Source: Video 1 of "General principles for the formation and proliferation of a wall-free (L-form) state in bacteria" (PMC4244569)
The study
The authors block synthesis of the precursor of the peptidoglycan cell wall in several bacterial species, in osmotically protective medium, to obtain cells without a wall (L-forms), and study how these cells behave and what they need.

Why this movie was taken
It follows individual live L-forms of Corynebacterium glutamicum (Gram-positive; wild type ATCC13032) in liquid nutrient broth with osmoprotective, sucrose-containing L-form medium (NB/MSM). D-cycloserine, an antibiotic that inhibits the wall precursor enzyme Ddl, is present to keep the cells wall-free. Cells from an exponential-phase L-form culture were allowed to settle in an adherent microwell dish, washed and given fresh medium. The movie is a single phase contrast panel with no fluorescent marker; cell bodies appear dark, often with bright halos. One image every 5 min, 64 frames; the printed clock runs from 0 to 315 min. Scale bar 3 µm. The stills of the paper's Figure 3A come from this movie.

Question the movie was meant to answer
What happens to the size, shape and number of individual wall-free C. glutamicum cells over time in this medium?

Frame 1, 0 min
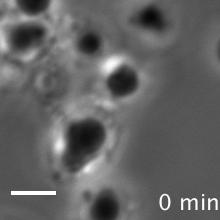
These are *Corynebacterium glutamicum* cells living without their wall. Walled cells of this species are short rods that insert new peptidoglycan at their poles and divide with a septum; the peptidoglycan also anchors the arabinogalactan and mycolic acid layers outside it. D-cycloserine blocks Ddl, which joins two D-alanines for the wall precursor, so the mesh that sets rod shape and resists turgor cannot be made. Sucrose in the medium balances the osmotic pressure that would otherwise burst the membrane. In *Bacillus subtilis* L-forms, excess membrane synthesis raises surface area relative to volume, and cells deform and split without the FtsZ division machinery. The movie tests whether these cells also grow and multiply, or merely survive and swell.

At the start the cells have lost rod shape and uniform size: some are nearly round, about 1.5–2 µm across, while the largest is a lopsided body about 3.5 µm long with a tapered lobe, and another is roughly triangular. Their dense, phase-dark interiors indicate that they retain their cytoplasm. Pale, ring-like material between them is probably vesicles or remnants of lysed cells. The lobe could be an early protrusion or just adhesion to the dish; one frame cannot show whether any cell is growing or dividing.

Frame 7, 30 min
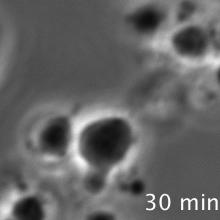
The largest L-form remodels its whole outline and pushes out a protrusion that is starting to pinch into a bud. Over the first 20 min it shifts from a lopsided wedge to a triangular body with more than one blunt corner. By 25 min one corner has drawn out into a long cone, making the cell nearly 5 µm long. Five minutes later the body is rounder, about 3.4 µm across, and a bud of roughly 1 µm hangs from it on a short neck.

This slow extension and abrupt rounding fits a membrane with more area than a sphere needs: without a wall to hold it, a thin protrusion probably becomes unstable and constricts, with no septum visible. The paler bud is probably thinner, and an adhering vesicle is not excluded. The neck is still connected, so this is not yet division. The body looks modestly larger, suggesting growth, though turning or flattening could contribute. Neighbours drift in and out between images, so cell number cannot be judged from them.

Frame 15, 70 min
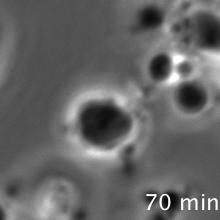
The large L-form loses its connection to the bud within 5 min but then spends the next 35 min changing shape without visibly dividing. By 35 min its outline is closed where the neck had been, and only small dark bodies lie nearby. The bud may have pinched off, been drawn back in, or been a loosely attached vesicle that drifted away; 5 min sampling cannot separate these, so a completed division is not established.

The cell then shifts from an angular outline at 45 min to a rounder one at 50–55 min and a blunt wedge at 65 min, whose point has softened by 70 min. This continual reshaping probably reflects membrane in excess of what a sphere needs, with no wall to fix a shape. Its width stays near 3.4 µm, so the modest enlargement suggested earlier does not continue measurably. Its dense interior argues that it remains intact. Neighbours still come and go between images, so they do not reveal proliferation.

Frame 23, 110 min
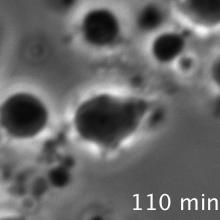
The large L-form now appears to be growing, and it turns from a compact body into one with protrusions. By 80 min it is nearly circular, about 3.3 µm across, yet its outline encloses about 8 µm², up from about 6.6 µm² at 70 min. It is a smooth oval at 85 min, shows an indentation along one side at 90 min and gains a blunt point on another side by 95–100 min. By 110 min one corner has drawn out into a tapered, lumpy arm, making the cell nearly 5 µm long.

The outline reaches about 9.5 µm² and the main body has not thinned noticeably as the arm extends, so stretching alone is a poor explanation. Added volume is likely, although flattening on the dish could still enlarge the outline. A near-circular outline shows little spare surface at 80 min, so the later folds and arm probably use membrane gained since then, with synthesis outpacing volume as proposed for *B. subtilis* L-forms (PMC5390494).

A small dark body lies just beyond the arm's tip. It could be a shed fragment, but similar bodies were already drifting nearby, so no division is established.

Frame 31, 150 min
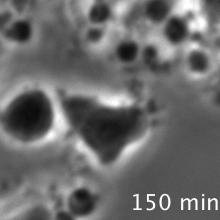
The large L-form now puts its spare surface into several blunt lobes rather than one arm, and it still does not divide. The arm is gone by 115 min, either drawn back or shed, since small bodies lie near that corner but others drift past too. The cell then spreads into two broad shoulders with a hollow between them, spanning about 5.3 µm at 130 min, when the notch is deepest at about 0.8 µm. By 140 min it has drawn in to about 4 µm and its outline has shrunk by about a quarter; by 150 min it has spread again into a three-cornered cell just over 5 µm across with a shallower notch. The notch therefore looks like a fluctuation of a slack envelope, not a committed constriction.

Inward-curving sides imply little turgor and more membrane than the volume requires. The corner opposite the notch persists throughout, so it may be pinned to the dish. The lobes are paler than the rounder neighbouring cell, probably because they are thinner. A loss and regain of outline within 20 min is too fast for growth, so flattening or tilt explains much of the wider span, and this interval adds little firm evidence for added volume.

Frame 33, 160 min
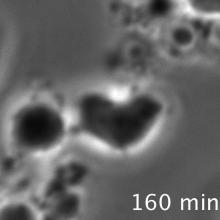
The large L-form pulls its flattened outline into a heart shape, reopening the notch between its two shoulders but still not dividing. At 155 min one shoulder has become a rounded lobe while the opposite corner is sharply pointed. By 160 min that corner has drawn in and blunted, both lobes are plump and dark, and the hollow between them is deep again. The span stays near 5.5 µm while the cell becomes shorter and darker, so cytoplasm has probably gathered into a thicker body. That fits the earlier suspicion that part of its width was flattening.

The notch's return supports a slack membrane bending repeatedly. It cuts in from one side only, and the opposite side bulges outward, so there is no waist that would separate two daughters. The withdrawn corner suggests that any attachment to the dish there was temporary.

A small dark body lies between this cell and its round neighbour, but separate particles were already drifting there, so a bridge between them is not established.

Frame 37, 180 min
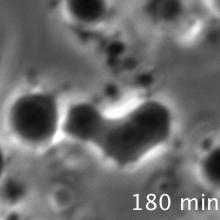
The large L-form now starts to split its body into two unequal parts, forming its first true waist. Through 170 min it keeps its heart shape, with the two shoulders drawn out somewhat. Then, within one 5 min step, one shoulder becomes a round, dark lobe about 2 µm across, joined to the larger body by a paler neck. At 180 min the neck is still broad, well over 1 µm, so the parts probably still share cytoplasm and division is not complete.

This waist differs from the earlier one-sided notch: the outline narrows from both sides, and the lobe has rounded up as its neck paled. Slack membrane can lower its bending energy this way, with cytoplasm probably moving out of the neck into both ends; no septum is visible. The span reaches about 7 µm without an obvious loss of the main body, consistent with growth, though the thin neck accounts for part of it.

The neighbour also deforms, from round to oval to tapered, then flattens facing the lobe, so it too probably has a soft envelope.

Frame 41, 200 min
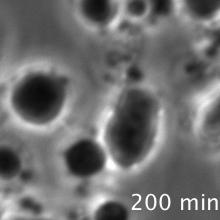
The large L-form appears to complete its division, releasing the lobe as a separate round cell about 2.5 µm across. The connection stays broad at 185 min, narrows through 190 min to a short pale neck by 195 min, and is no longer visible at 200 min, when both bodies have closed, convex outlines. They still lie almost touching, so a tether too thin to resolve remains possible.

Constriction thus takes about 20–25 min, but the last connection is lost within one 5 min interval. This fits a thinning membrane neck becoming unstable and breaking, with no septum seen. The products are unequal, as expected if membrane shape rather than a division machine positioned at midcell sets the split.

The larger daughter, bent and two-lobed until 195 min, relaxes into a smooth oval roughly 5.5 µm long. Parting with the lobe probably used up some of its excess surface. Both daughters stay phase-dark, so neither has visibly lysed.

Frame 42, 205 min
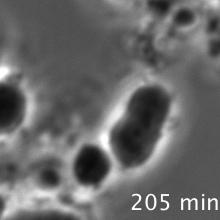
The larger daughter still has spare membrane after division. Within 5 min its smooth oval becomes two-lobed again, with a shallow hollow on one side. The far side stays nearly straight, so this is a bend in a slack envelope rather than a waist that commits it to a second division. My earlier suggestion that parting with the lobe used up much of its excess surface now looks too strong; the oval was probably a passing shape.

The cell is also darker and more evenly dense. Its summed darkness rises by about 40% within 5 min while its sister's is unchanged, more than moving cytoplasm about inside the cell would explain, so the paler oval was probably tilted or partly out of focus and has now settled level. Its length, near 6 µm, does not by itself show growth.

The smaller daughter remains phase-dark and about 2.5 µm across, with a short taper at the end away from its sister. A clear gap persists while the larger cell tilts, which supports separation, though an unresolved tether is still possible.

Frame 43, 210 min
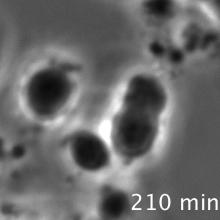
The larger daughter now narrows from both sides, so its one-sided bend has become a shallow waist between two lobes. The waist is still about 2 µm wide, nearly as broad as the lobes, and the earlier notch came and went, so this may be the start of a second constriction or another fluctuation. The lobe nearer its sister has a dense centre with a paler rim, while the other is lumpier and paler. Cytoplasm has probably redistributed into uneven thickness, though tilt or focus could contribute. Its length, just under 6 µm, shows no growth over this step.

The smaller daughter stays dense and smooth, about 2.5 µm across, and carries a thin, pale extension on the side away from its sister. This could be spare membrane drawn into a tubule or attached debris. The gap between the sisters persists, further supporting separation.

The round cell nearby, just under 3 µm across, is probably the same neighbour that has stayed beside this lineage since about 110 min. It has kept much the same size and shows no division, so wall-free cells in the same field are not all multiplying at the same pace. The smaller dark body beyond the sisters has drifted into view.

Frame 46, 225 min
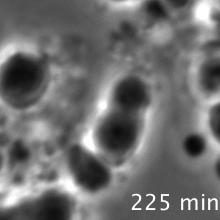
The larger daughter reshapes its constriction and ends with its clearest waist since the first division. The shallow waist of 210 min was not a steady start: by 220 min the cell has bent into a bean, with a notch on the side facing its sister and a smoothly convex opposite side. By 225 min it narrows from both sides again, to about 1.5 µm and farther from the sister, between two dense, rounded lobes of about 2 and 2.6 µm. Cytoplasm has probably moved into the lobes, leaving a thinner, paler neck that is still connected. Length stays near 6 µm, so this is redistribution without measurable growth.

The smaller daughter also deforms, from nearly round to a tapered body about 3.5 µm long, paler toward its tip. The taper lies where the thin extension was, which favours spare membrane over attached debris, though turning could add apparent length. The sisters now nearly touch, so contact may help shape their facing sides.

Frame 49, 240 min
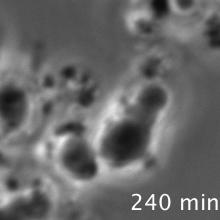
The larger daughter does not tighten its waist into a second division; its two parts stay connected by a lengthening, paler neck. The lobes are nearly equal at 230 min, and by 235 min the far part has stretched into a blunt club and the cell is about 6 µm long. By 240 min that far lobe looks like a small, pale knob under 2 µm across, beside a dense body about 3 µm wide. The shrinkage is probably mostly tilt or focus: the cell's summed darkness falls by about a third within 5 min, which moving cytoplasm from one end to the other would not cause. The neck is still over 1 µm wide and total length stays near 6 µm, so neither scission nor growth is evident.

The smaller daughter draws in its taper within 5 min, becoming a dense oval, which further favours spare membrane over debris. It then turns paler from 235 min, before its sister does, with one darker end at 240 min; it has probably tilted or risen on its own, and its outline remains intact.

A dark crescent beside it and small bodies near the knob could be shed fragments, but particles drift throughout, so they do not establish new cells.

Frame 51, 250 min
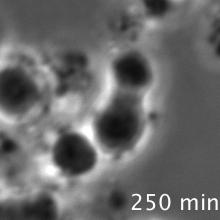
The larger daughter's second constriction now shows clearly, as two dense, round bodies joined by a pale neck. At 245–250 min the far lobe is about 2.2–2.5 µm across and the opposite body about 2.8 µm. By 250 min a narrow pale band marks the lobe's base, and the rest of the neck tapers into the larger body as a grey shoulder. The thinnest part is paler than the waist was at 225–230 min, so cytoplasm has probably moved out of the junction into both ends, leaving it the likely place to break. Some grey material still bridges it, so scission is not established.

The lobe's larger, darker outline than at 240 min does not require cytoplasm to have flowed back, because the whole cell regains the darkness it had at 235 min; a return to focus is enough. Total length rises from about 6 to nearly 7 µm, mostly by 245 min; stretching or levelling of a tilted cell could explain this as well as growth.

The smaller daughter is dense and nearly round again, about 2.6 µm across.

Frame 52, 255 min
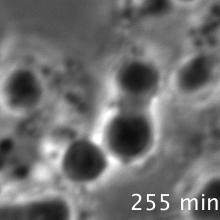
The larger daughter now consists of two dense, round bodies joined by a faint, even bridge. The grey shoulder that tapered into the larger body at 250 min has largely cleared. That body is now nearly round, about 2.7 µm across, and the lobe is about 2.3 µm wide. Cytoplasm has probably drained from the shoulder, leaving a thin membrane tube or sheet along the whole neck. The thinnest point is no paler than the band at the lobe's base was 5 min earlier, so the neck has evened out rather than come closer to breaking. Total length has not increased, so this is redistribution rather than measurable growth.

Separation is not shown: a bright halo fills the gap between the larger body and its sister, but the space between body and lobe stays grey, suggesting that thin material remains.

The smaller daughter remains dense and about 2.5 µm across. The oval cell beside the lobe has drifted in, so it is not a new daughter.

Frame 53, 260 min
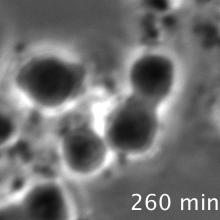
The larger daughter's second division stalls, with both parts still joined by a thin neck. The grey shoulder that had largely cleared by 255 min is back, tapering from the larger body toward the lobe. The thinnest point, again at the lobe's base, is as pale as before, so the junction itself has not refilled. Cytoplasm may have moved from the larger body into its own side of the neck, or the cell may have tilted; neither requires flow between the two parts. The lobe is dense and about 2.5 µm across, but total length remains near 6.3 µm, so growth is not shown.

The smaller daughter stays intact, with a dense centre and paler margin that probably reflect uneven thickness or focus.

The neighbour looks lemon-shaped and over 4 µm long, twice the outline it had 5 min earlier, far too fast for growth. A cell of about this size has been beside the lineage for more than two hours, so it is probably the same cell, seen tilted or out of focus at 255 min and stretched or flattened now.

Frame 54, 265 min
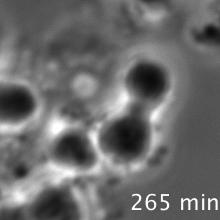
The larger daughter's neck narrows into a short, distinct stalk between two dense, round bodies. The grey shoulder has been taken up into the larger body, now about 3 µm across, while the lobe stays near 2.5 µm. The neck has narrowed from both sides to roughly 1.1 µm, its narrowest so far, but its thinnest part is no paler than 5–10 min ago, and grey material still spans it. The stalk is therefore a change in neck shape, probably as cytoplasm leaves the shoulder, with the parts still joined. Total length rises to nearly 7 µm, but stretching or levelling could explain that without growth.

The smaller daughter changes from round to a blunt triangle yet stays dense, so it too retains a deformable envelope.

The lemon-shaped neighbour is gone from its place, where a pale disc about 1.6 µm wide now lies. Lysis leaving a ghost is possible, but a dense cell now cut by the field's edge on that side is probably the same neighbour shifted, so neither death nor division is established.

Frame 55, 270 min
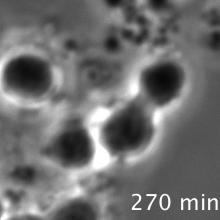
The larger daughter again loses its distinct stalk without clearly dividing. The larger body, still about 3 µm wide, now rises to a grey shoulder aimed at the lobe, and only a narrow pale-grey band separates the two. That band is the palest the junction has been, so the neck is probably thinning further at the lobe's base even while the body's side of it fills. Alternatively, the stalk broke there and its remnant was drawn into the body. The gap lacks the bright halo that separates the sisters, so thin material probably still joins the parts. The lobe stays near 2.5 µm and the pair has not lengthened, so growth is not shown.

The smaller daughter changes from a blunt triangle to a dense body with two pale, tapered points facing away from its sister, probably spare membrane drawn out with little cytoplasm.

The pale disc is gone, and the dense neighbour has moved back into view at about its usual size, which argues against its having lysed.

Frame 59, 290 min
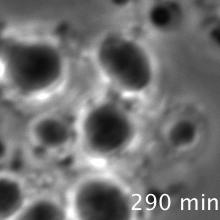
The larger daughter's second division nears completion, but the link is not clearly broken by 290 min. Through 275–285 min its body repeatedly rounds up and tapers toward the lobe, and the junction thins further, becoming much paler by 280 min before a grey cone reaches the lobe at 285 min. By 290 min the body has closed into a round cell about 2.7 µm across, and only faint grey strands cross the gap. The gap is still darker than the one that opened beside the first daughter, so a thin tether probably persists. This neck has been constricting for over an hour, against 20–25 min for the first, with no septum visible.

The former lobe stretches from round to an oval nearly 4 µm long within the last step, too fast for growth; it probably unfolded spare membrane.

The smaller daughter from the first division now looks under 2 µm across and paler. It has faded and recovered before, so it has probably left focus again, though shed material or replacement by drift is possible. The large neighbour looks thin and pale at 285 min and full and dense again at 290 min, so it too has probably tilted rather than lysed.

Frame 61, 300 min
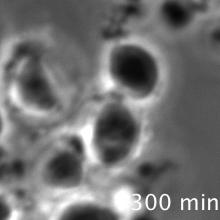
The two parts of the dividing cell stay distinct and keep remodelling, showing that both still have soft envelopes. The former lobe turns from oval to angular by 295 min, then rounds into a dense body about 3 µm across. Its partner stretches from round to an oval nearly 3.9 µm long by 295 min and looks paler at 300 min. That is too fast for growth, so it has probably flattened or unfolded spare membrane. Grey material lies between them in both images, at least as dark as at 290 min, so a thin tether probably still joins them.

A pale band crosses the stretched cell, but its outline stays convex. The band could be a fold, a thin zone or an internal vesicle; it is not evidence of a third division.

The probable first daughter is dense again at 295 min, about 2.2 µm wide, so its earlier paleness was probably focus rather than lost material. A small dark body beside it at 300 min could be a shed bud, as a nub sat on that side at 295 min, or drifting debris.

The neighbour changes from a dense body to a thin, pale wedge. It looked thin and pale at 285 min too and was full again 5 min later, so turning or flattening is likelier than lysis.

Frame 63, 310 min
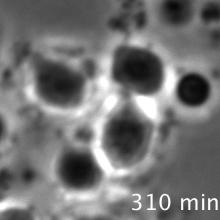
The second division is still unfinished: a thin stalk seems to join its two parts. By 305 min the partner tapers toward the former lobe, and by 310 min a grey stalk about 0.6–0.7 µm wide spans the gap, with bright halos on both sides. The link is about as grey as at 295–300 min, so the same fine tether has probably persisted and is now drawn into clear view, although two separate cells touching through a new protrusion would look similar.

The former lobe goes from round to angular, and its partner loses the pale band, so that was a passing fold or uneven thickness.

The probable first daughter widens from about 1.8 to 2.5 µm in 5 min, too fast for growth. Its outline has swung between about 2 and 5 µm² over the last hour, so changes in height, flattening or focus are the likely cause, and its true size is uncertain. The small body beside it stays separate, consistent with either a shed bud or debris.

The neighbour is dense and full again, which argues against lysis if it is the same cell. A new round cell has drifted in.

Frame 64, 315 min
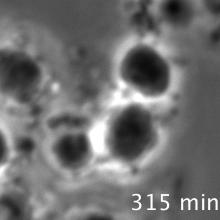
The second division now looks complete: the stalk between its two products is gone within 5 min, both outlines have closed, and a bright halo fills the gap like the one beside the first daughter. A long, slow thinning has thus again ended in a quick loss of the last link. A small grey fleck in the gap may be a stalk remnant, and with only one image a tether too fine to resolve remains possible. The former lobe relaxes from angular to a dense oval about 3 µm across, while its partner withdraws its taper but stays faceted, so its membrane is still slack.

The probable first daughter narrows to about 2.1 µm with a small notch; an elongated, beaded body beside it could be drawn-out membrane or drifting debris.

Over 315 min, one wall-free cell has thus probably become three. Their combined outline, about 15 µm², is roughly twice the original cell's at 30 min, which supports growth, but it had already reached that size by 205 min and has only fluctuated since. The second division therefore came with little measurable growth, although rounding of flat bodies could hide added volume. The large neighbour has stayed nearby for over three hours without dividing.

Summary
D-cycloserine stops these *C. glutamicum* cells from making wall precursor, and sucrose protects them from bursting. Without a wall to fix its shape, the tracked L-form reshapes continually. It pushes out a protrusion by 25–30 min whose fate is unclear, rounds up and starts to enlarge from about 75–80 min, and folds into lobes and a heart shape by 160 min. It forms a true waist at 175–180 min and by 200 min probably releases a round cell about 2.5 µm across. The larger daughter narrows again from about 210–225 min. The shoulder beside this second neck comes and goes, but its thinnest point mostly keeps getting paler; a fine link seems to last to 310 min and is gone at 315 min.

The likely mechanism, known from *B. subtilis* L-forms (PMC5390494), is excess membrane synthesis: surplus surface favours lobes and necks, and thin necks break. The study's companion movies support it in this species. With cerulenin, which blocks fatty-acid synthesis, many cells end as large, smooth spheres by about 16 h; without it the field fills with irregular small bodies. No septum is visible here, but phase contrast cannot exclude division proteins or show membrane synthesis.

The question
The movie answers partly. Shape is clear: wall-free cells are irregular and keep changing, from lopsided (0 min) to heart-shaped (160 min), two-lobed (225 min) and stalked (265 min). Number is fairly clear for one lineage: one cell probably becomes three unequal cells (200 and 315 min), though very fine tethers cannot be excluded and the first daughter's identity is uncertain after 285 min. Size is less secure. The outline stays near 7 µm² from 30 to 75 min, doubles to about 15 µm² by 205 min, then fluctuates around that value. This supports growth before the first division, but flattening affects outlines and volume was not measured. Cells differ: a neighbour just under 3 µm across, probably the same cell, stays beside the lineage from about 110 min without dividing or clearly growing, and a smaller attached body keeps its place from 5 to 140 min without growing. Other bodies drift through, so the movie gives no population rate of growth, division or death.

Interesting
1. The two divisions run at different speeds. The first constriction takes 20–25 min and follows a doubling of the outline; the second lasts 90 min or more, while the outline no longer rises clearly. New membrane supply may set the pace. Confidence is moderate for the timing and low for the cause. Test with faster imaging, a membrane dye, photobleaching of cytoplasmic GFP across the neck, and cerulenin added once a neck has formed.

2. Corners and facets persist, notably at 115–155 min and at 315 min. A purely fluid membrane should round off, so stiff remnants of peptidoglycan, arabinogalactan or mycolate layers, or adhesion to the dish, may hold them. The smooth spheres formed under cerulenin suggest that any such remnants yield when the cell swells. Confidence is low. Test with fluorescent D-amino acids, trehalose-based mycolate labels and a non-stick surface.

3. The smaller first daughter shows no clear growth: its apparent width swings between about 1.7 and 3.3 µm, probably with shape, height and focus, without a lasting rise. Unequal splitting might leave a cell without a chromosome; in *B. subtilis* L-forms some blebs appear to lack DNA (PMC7434903). Confidence is low, because its identity is uncertain. Test by tracking labelled DNA and daughter growth in microfluidic traps.

